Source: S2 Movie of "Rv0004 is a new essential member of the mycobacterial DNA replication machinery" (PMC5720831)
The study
The authors ask what this previously uncharacterized gene, located near the chromosomal origin of replication, does in mycobacteria. They use Mycobacterium smegmatis strain Tet-DciA: its own dciA is deleted and replaced by the M. tuberculosis copy, which is expressed only when the inducer anhydrotetracycline (ATc) is present.

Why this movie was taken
It is the depletion condition; a companion movie shows the same strain kept with ATc. ATc was removed 10.5 h before imaging and stayed absent. Live cells grow at 37°C in a microfluidic device with constantly flowing medium; its viewing chambers are 60 µm across and under 1 µm high. Single greyscale panel: widefield fluorescence of FM4-64, a membrane dye in the medium used to stain septal membranes. One frame every 15 min; printed clock runs from 0 to 40 h. Scale bar 15 µm.

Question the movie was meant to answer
How do cells grow, form septa and divide as dciA is depleted, and do size, shape, staining or survival change over time?

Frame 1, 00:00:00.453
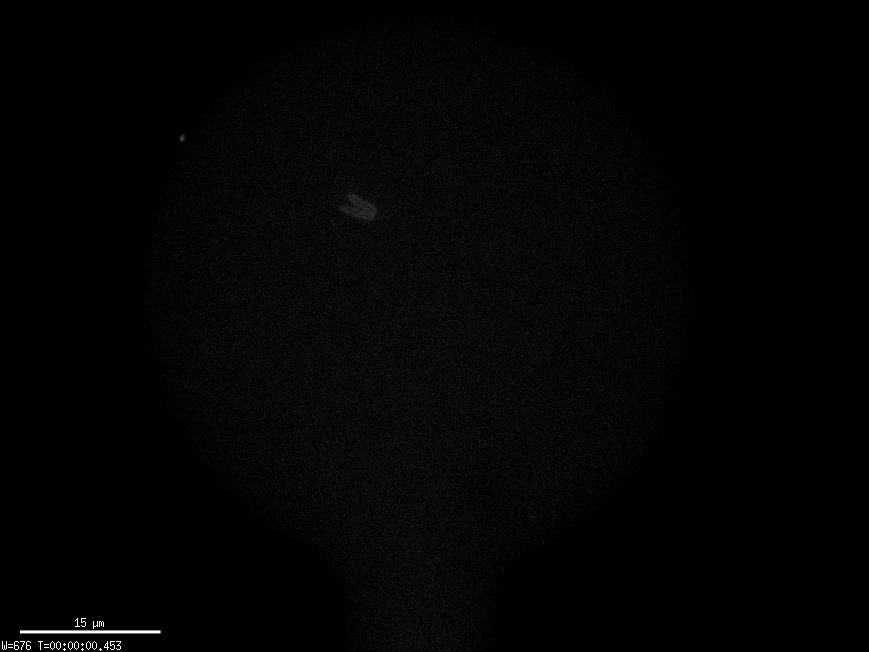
Mycobacterium smegmatis is a rod that grows by adding envelope at its poles, usually faster at the old one. It normally copies and segregates its chromosome before a septum closes between the daughters, roughly every 3 h in rich medium at 37°C. FM4-64 inserts into membranes, so it outlines cells and marks septa, but it does not show DNA.

Here, the only dciA copy needs ATc. Without inducer, existing DciA should fall through dilution by growth and any turnover. In other bacteria, DciA-family proteins work with the replicative helicase DnaB, so a replication defect is a reasonable prediction. The movie can test it only indirectly: if growth outlasts chromosome duplication, cells should elongate, misplace or skip septa, or die.

At clock zero, after 10.5 h without ATc, the chamber's founders are a tiny cluster, apparently two short rods about 4 µm long, lying side by side and meeting at one end. This V shape probably records a recent division, since mycobacterial daughters often snap apart yet stay hinged, though chance contact is possible. Their normal length suggests that enough DciA has persisted for near-normal division so far. Staining is faint, with no distinct septum resolved, and one frame cannot show whether they are growing.

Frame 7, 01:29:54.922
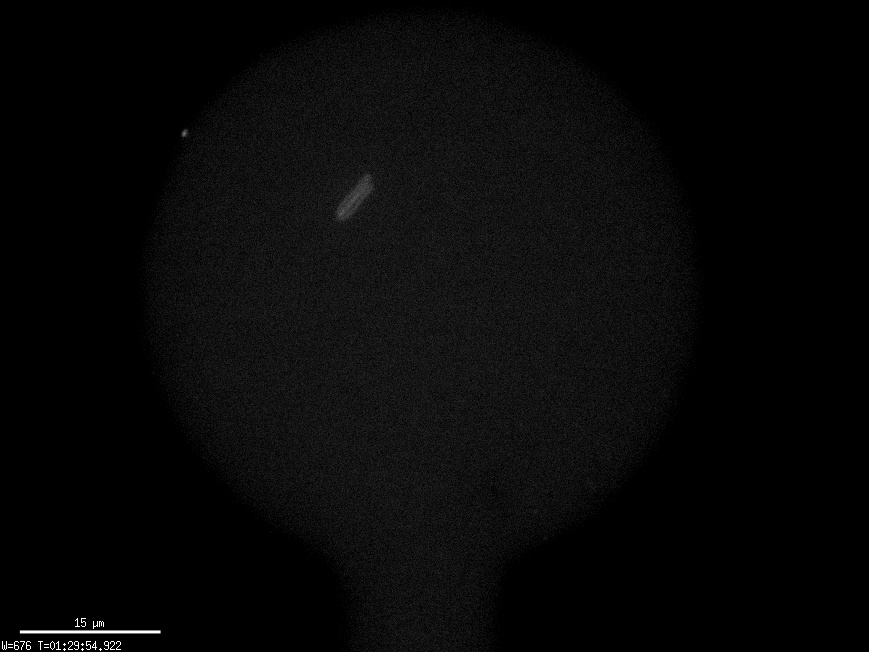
The two founders are growing: over 90 min each rod lengthens from roughly 4 to 5.5 µm, with no division. This pace roughly fits a doubling time near 3 h, so envelope synthesis continues about 12 h after inducer removal. Growth alone does not show that replication is intact, because cells can keep elongating after chromosome copying falters; the more telling test is whether the rods divide on time. The frames also cannot show which pole is adding the new material.

The open V closes within the first half hour, leaving the rods lying side by side. They turn together as a unit, so they are probably adhering to each other but only loosely held by the chamber, with flow reorienting them.

FM4-64 outlines become stronger, but the surrounding medium brightens too, so the rise mostly reflects dye arriving and loading into membranes rather than an envelope response. No cross-band marks a septum yet, as might be expected in cells that divided recently.

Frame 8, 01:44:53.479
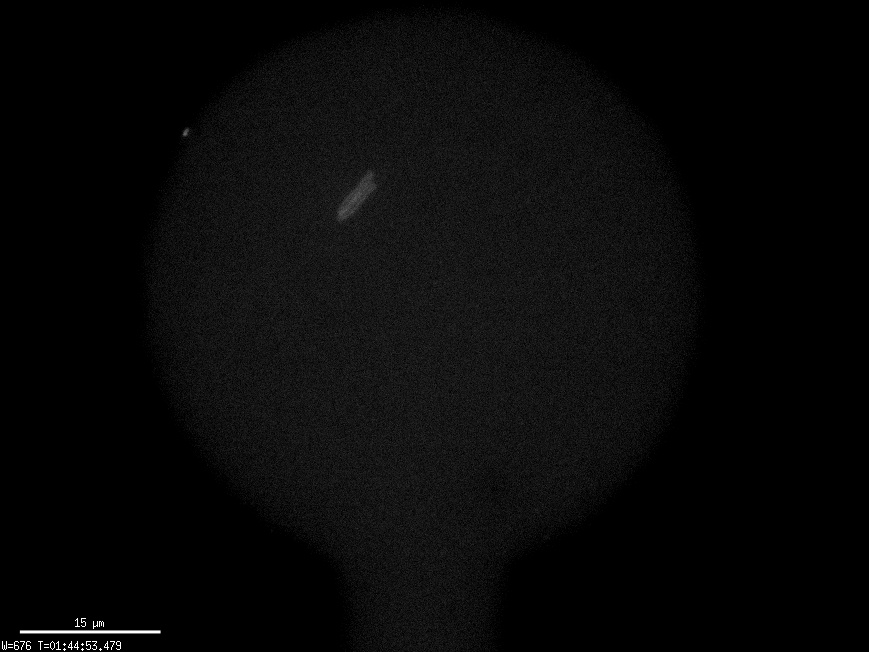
The two founders probably keep elongating without dividing: the pair lengthens by only a few tenths of a micrometre in 15 min, about what a 3 h doubling time predicts but close to the blur of the image. So envelope synthesis shows no sign of stalling about 12 h after inducer removal.

The rods stay side by side with their ends slightly staggered at one side, and they barely move or turn, so they are sitting more steadily than earlier. As each rod lengthens, contact with its sister and the shallow chamber may be steadying them, though weaker local flow would look the same.

FM4-64 marks the long boundary between the cells, but no clear band crosses either rod, so septation is not yet evident. That is not a delay: less than one normal cell cycle has been observed, and a young septum could be lost in this dim staining.

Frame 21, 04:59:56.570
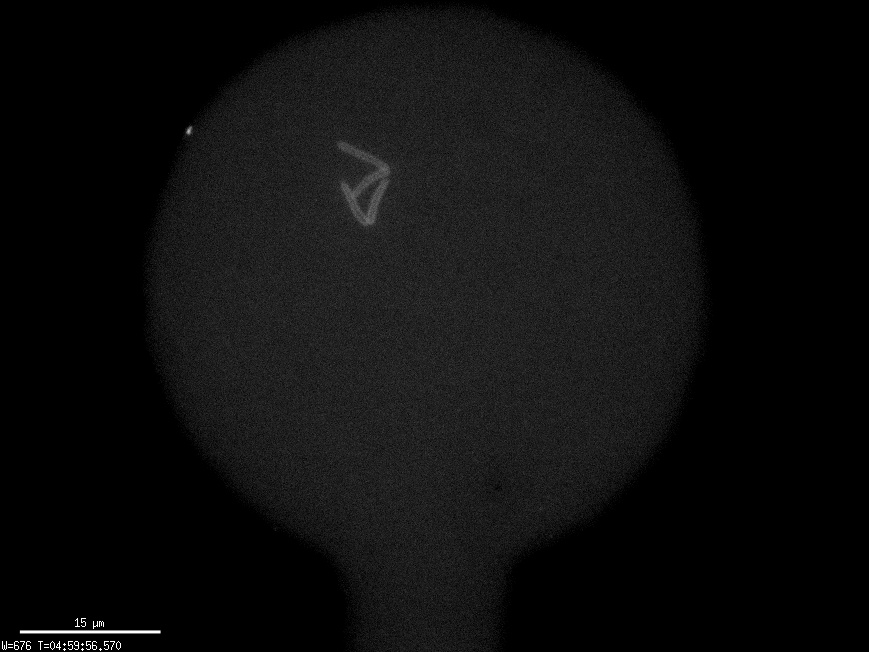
Both founders have divided, so about 15.5 h after inducer removal these cells can still elongate, build septa and separate daughters. FM4-64 first concentrates near the middle of the pair by clock 2:15 and more sharply by 2:45, probably as new septal membranes, though the rods are too tightly packed to assign each signal to a founder. By 3:30 the pair has opened into four rods, and each sister pair remains hinged at an end. This fits V-snapping, in which the outer wall tears unevenly after the septum is complete. One daughter then swings progressively around its junction, driven perhaps by growth, wall tension or flow.

The daughters keep growing, reaching roughly 4.5–6 µm by clock 5:00. Uneven lengths are common in mycobacteria, whose poles grow asymmetrically. Division about 3 h into the movie is near the normal pace, so depletion shows no clear defect yet. Residual DciA may suffice, or these divisions may have followed replication completed earlier; FM4-64 cannot distinguish the two.

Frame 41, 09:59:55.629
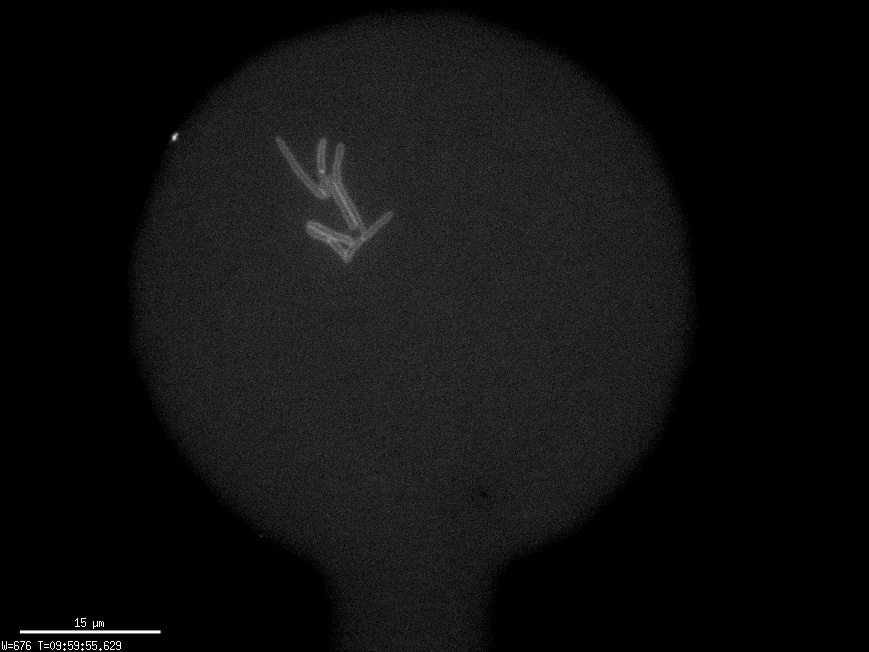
The cluster completes a second round of growth and division, still with ordered septation. FM4-64 forms sharp bands near the middle of three rods by clock 6:00, both lower rods and one upper rod, about 2.5 h after these daughters appeared. The lower rods bend open at their bands between about 6:45 and 7:30. The upper rod, by then about 11 µm long, bends only by 8:30–8:45; one daughter swings out as a long segment by 9:15. Septum to snap therefore takes about 1 h in some cells and 2.5 h in another.

At 10:00 the upper daughters measure roughly 8 and 6 µm. The shorter carries a new FM4-64 band near its middle from 9:45, probably the next septum.

About seven or eight rods are now present, with overlap hiding the exact count, and summed length has roughly doubled in 5 h. Long cells and a late separation would fit failing chromosome duplication about 20 h after inducer removal, as DciA dilutes. However, mycobacteria normally divide unevenly and separate at varied times, and the chromosomes are unseen, so this is only an early hint. No cell visibly lyses.

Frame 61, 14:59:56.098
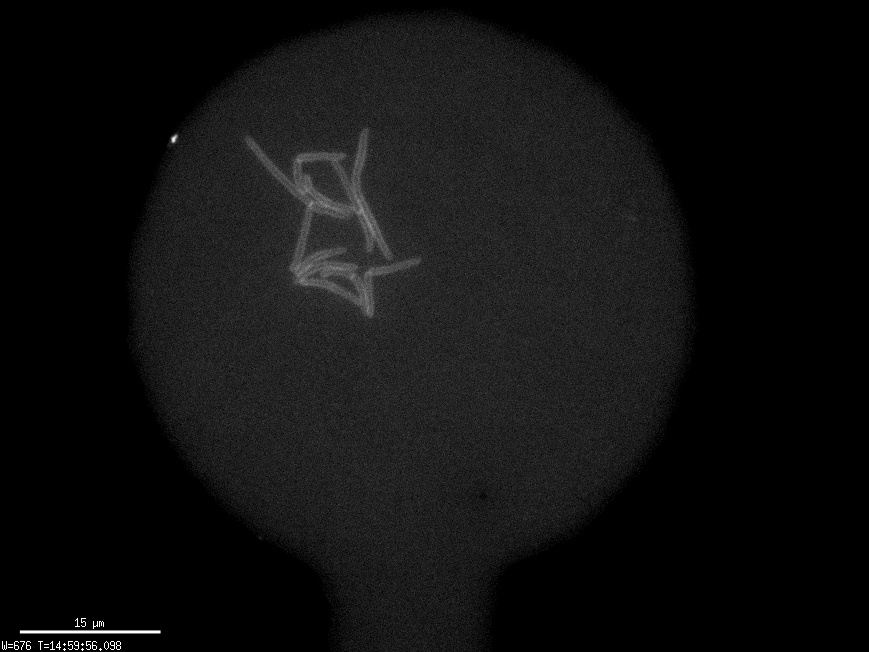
The population completes roughly a third doubling, so about 25 h after inducer removal these cells still elongate, build septa and separate. Some 13 to 15 rods are now present, up from seven or eight, though overlaps hide the exact count. Summed length has again about doubled in 5 h, so growth is slower than the expected 3 h pace but not stalling.

Two divisions show their sequence clearly. At clock 13:15, FM4-64 forms a sharp band on a rod in the upper group and another on a rod at the lower edge. By 14:15 a rod bends open at each site, as expected when a completed septum precedes V-snapping. Sisters that stay hinged make the growing lineage an angular network and probably bow some rods as they lengthen.

A few rods appear 9–10 µm long, but end-to-end neighbours could mimic this. Division still roughly matches growth, so the earlier hint of replication failure is not strengthened. No cell visibly lyses.

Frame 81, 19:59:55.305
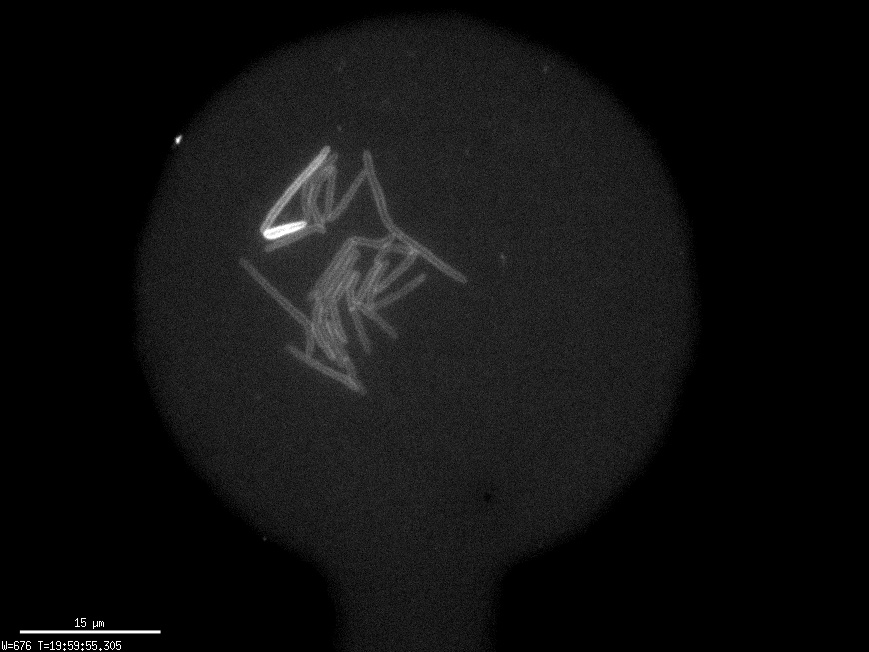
The lineage now splits in fate: most cells keep growing and dividing about 30 h after inducer removal, but two sisters probably lose envelope integrity just as they separate. At clock 15:00 they still form one dividing rod about 14 µm long in the upper group, with a clear FM4-64 band between them. Between 16:00 and 16:15 the rod snaps into a sharp V, and the shorter sister, about 4.5 µm, takes up far more FM4-64 in the same step. Its 10–11 µm partner stains slightly more from 16:00, flares at 18:00–18:15, falls back by 18:30, then climbs slowly. Neither lengthens much afterward, so both have probably stopped growing. Wall rupture at the septum during snapping could open the barrier; damage already shared by both cells could too. Neither lyses, so death is likely but unproven, and one pair cannot tie it to DciA loss.

Elsewhere, FM4-64 bands appear along a trailing chain by 17:30, some only 2–4 µm apart, and it bends at such a site by 18:15, consistent with septation and V-snapping. About 25 rods are now present, some near 10 µm. Such uneven lengths fit division slipping out of step with growth, though hidden junctions could exaggerate them.

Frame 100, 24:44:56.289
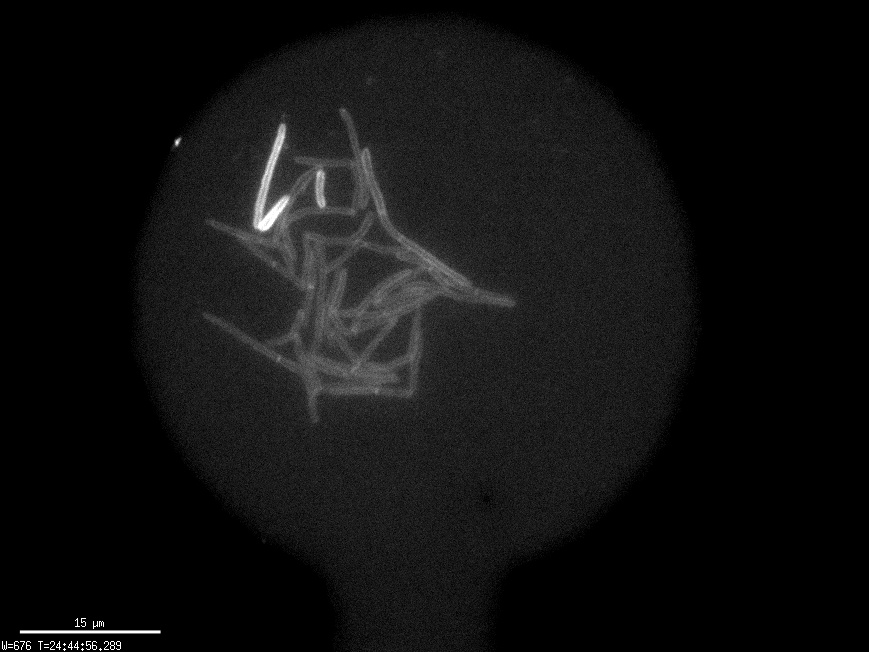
The lineage's fates diverge further about 35 h after inducer removal: most cells still grow and divide, but a third has probably lost envelope integrity. This short rod, about 4 µm long, becomes distinct in the upper group by clock 22:30, then takes up much more FM4-64 from 23:15 onward. The earlier bright pair stays near 4.3 and 11 µm, so both have now clearly stopped growing and are merely swung around by neighbours. All three keep their rod outline, which argues against lysis; death remains probable.

Dimmer cells expand the network to perhaps 35–40 rods, though crossings make the count rough. At the lower edge, an FM4-64 band appears on a long rod by 21:15–21:30; the rod stays nearly straight for over an hour, then bends sharply near that site by 23:15–23:30, consistent with a septum that matures before V-snapping. Another band, on an 11 µm outlying rod, persists from 22:45 to 24:45 without bending. Long rods and sporadic failures fit increasing replication stress as DciA dilutes, but dye or imaging stress could contribute.

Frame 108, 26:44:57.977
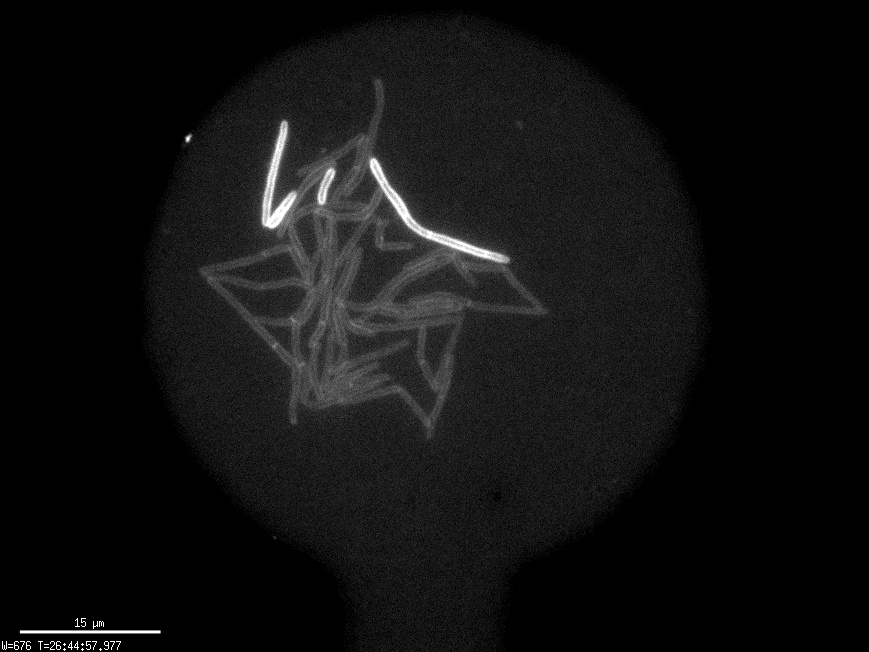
Envelope failure now probably reaches a chain of unseparated cells, about 37 h after inducer removal. The bent, roughly 19 µm structure in the upper group, already slightly brighter than its neighbours, takes up much more FM4-64 between clock 26:00 and 26:30. It looks like a filament, but two FM4-64 bands about 3.5 µm apart lie near its bend from before the rise, so it is probably two or three cells joined by septa. All parts brighten together and keep nearly the same relative staining. Either the septa leave the compartments connected or the cells share the same damage. Total length barely changes over these 2 h, so growth had probably stopped before the barrier failed. That order would fit blocked chromosome duplication leading to arrest and then death, but the DNA is unseen. The three earlier bright cells also do not grow, and none lyses.

The dimmer cells still divide. FM4-64 bands appear on one rod below the chain by 26:00 and on another along the lower edge from 24:45, and both sites are bent by 26:30, as in V-snapping. By contrast, the band on the outlying rod has now persisted 4 h without bending, suggesting delayed separation.

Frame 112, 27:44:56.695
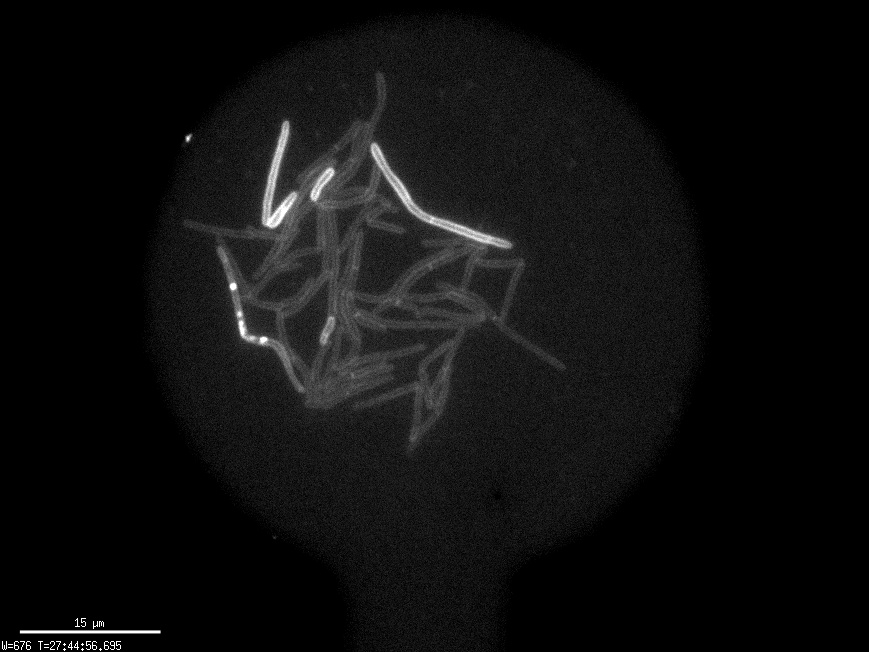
The sister cells of one outlying division fail almost together, about 38 h after inducer removal, soon after their delayed separation. The rod whose septal band had persisted since clock 22:45 bends sharply at that site between 27:00 and 27:15, so its septum did separate, roughly 4.5 h after becoming visible. It leaves a straight outer sister of about 10 µm and an inward sister that appears to be one curved cell of about 9 µm. Both still stain normally at 27:30; by 27:45 FM4-64 fills dense spots on both sides of the bend and also brightens the rest of the inward sister. The spots suggest that dye entered or membrane aggregated locally, nearest the new poles. Wall rupture during snapping is one possibility; shared replication damage is another. Their rod outlines persist, so full lysis is not shown.

A roughly 3 µm cell in the central bundle stains more strongly from 27:00. Such a short cell could have inherited little or no chromosome, but DNA is unseen. The bright 19 µm chain does not lengthen. Dim cells remain the majority, though links at the network's left and right corners give way, letting the rods swing apart.

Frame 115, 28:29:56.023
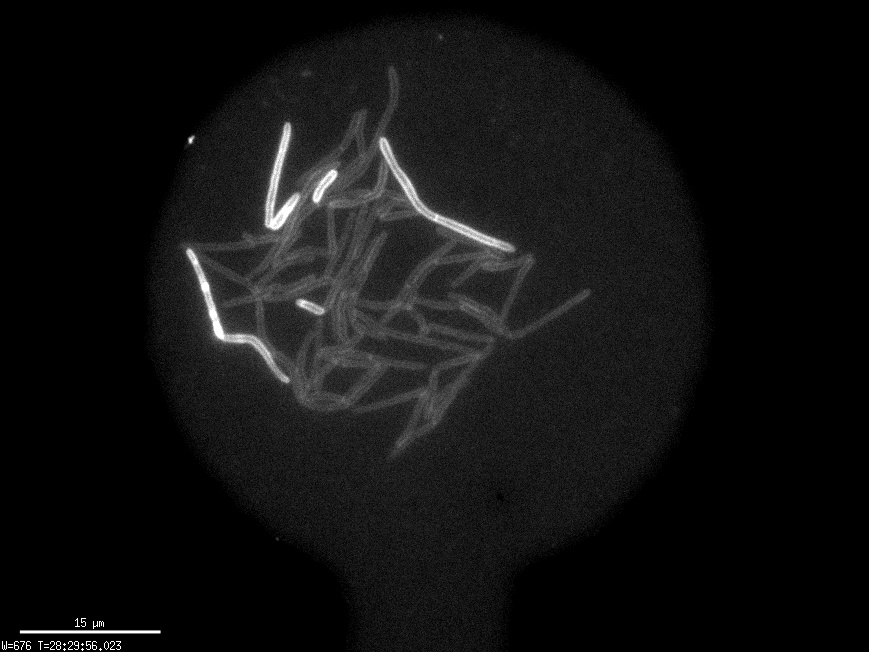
The outlying sister cells complete their barrier failure within about 45 min, roughly 39 h after inducer removal. In the 10 µm sister, FM4-64 is patchy at clock 27:45, then spreads between the dense spots and labels nearly the full length by 28:15. The inward sister, a bent cell of about 9 µm, becomes evenly outlined over the same time. Dye therefore probably entered or accumulated locally first, then reached most of the membrane, so dense spots may be an early stage of barrier failure, seen here because it was caught at onset. Rod outlines still persist, arguing against lysis.

The 3 µm cell keeps taking up dye without lengthening, and by 28:15 it swings out of the central bundle, probably pushed by neighbours. The bright 19 µm chain also stays the same length. Dim cells remain the majority; the lower bundle opens into angled rods by 28:15–28:30, which division, growth or flow could each explain.

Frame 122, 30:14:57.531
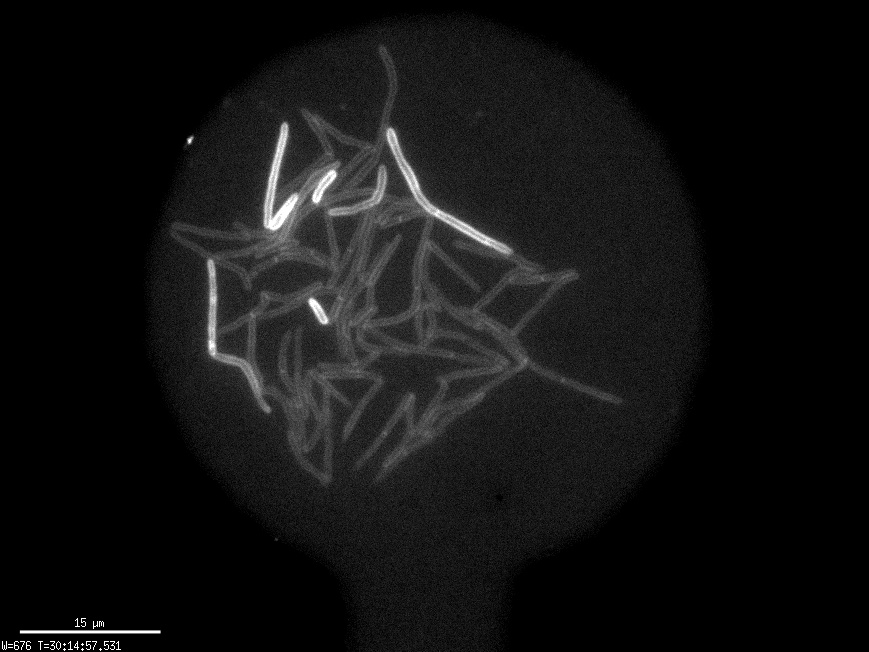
Gradual barrier failure probably spreads to another long cell about 41 h after inducer removal, while most of the lineage keeps growing. A bent rod in the upper group, roughly 8–9 µm long, takes up more FM4-64 from about clock 29:00 and brightens slowly along its length without elongating. This takes over an hour, unlike the outlying sisters, which filled within half an hour, so barriers can leak slowly or fail abruptly.

The outlying failed cells now lose signal over about 1.5 h but keep their length and outlines. Their membranes may be degrading or shedding dye, though bleaching could contribute. The 3 µm cell stays strongly stained and does not grow.

Dim rods still expand the network. One at its right edge lengthens from about 9.5 to 11 µm while swinging around its junction, and by 30:00 it carries an FM4-64 spot about 4 µm from that junction, probably an off-centre septum. An upper hinge parts by 29:30, freeing two rod tips. The lower bundle keeps splaying, but overlap hides which bends are new divisions.

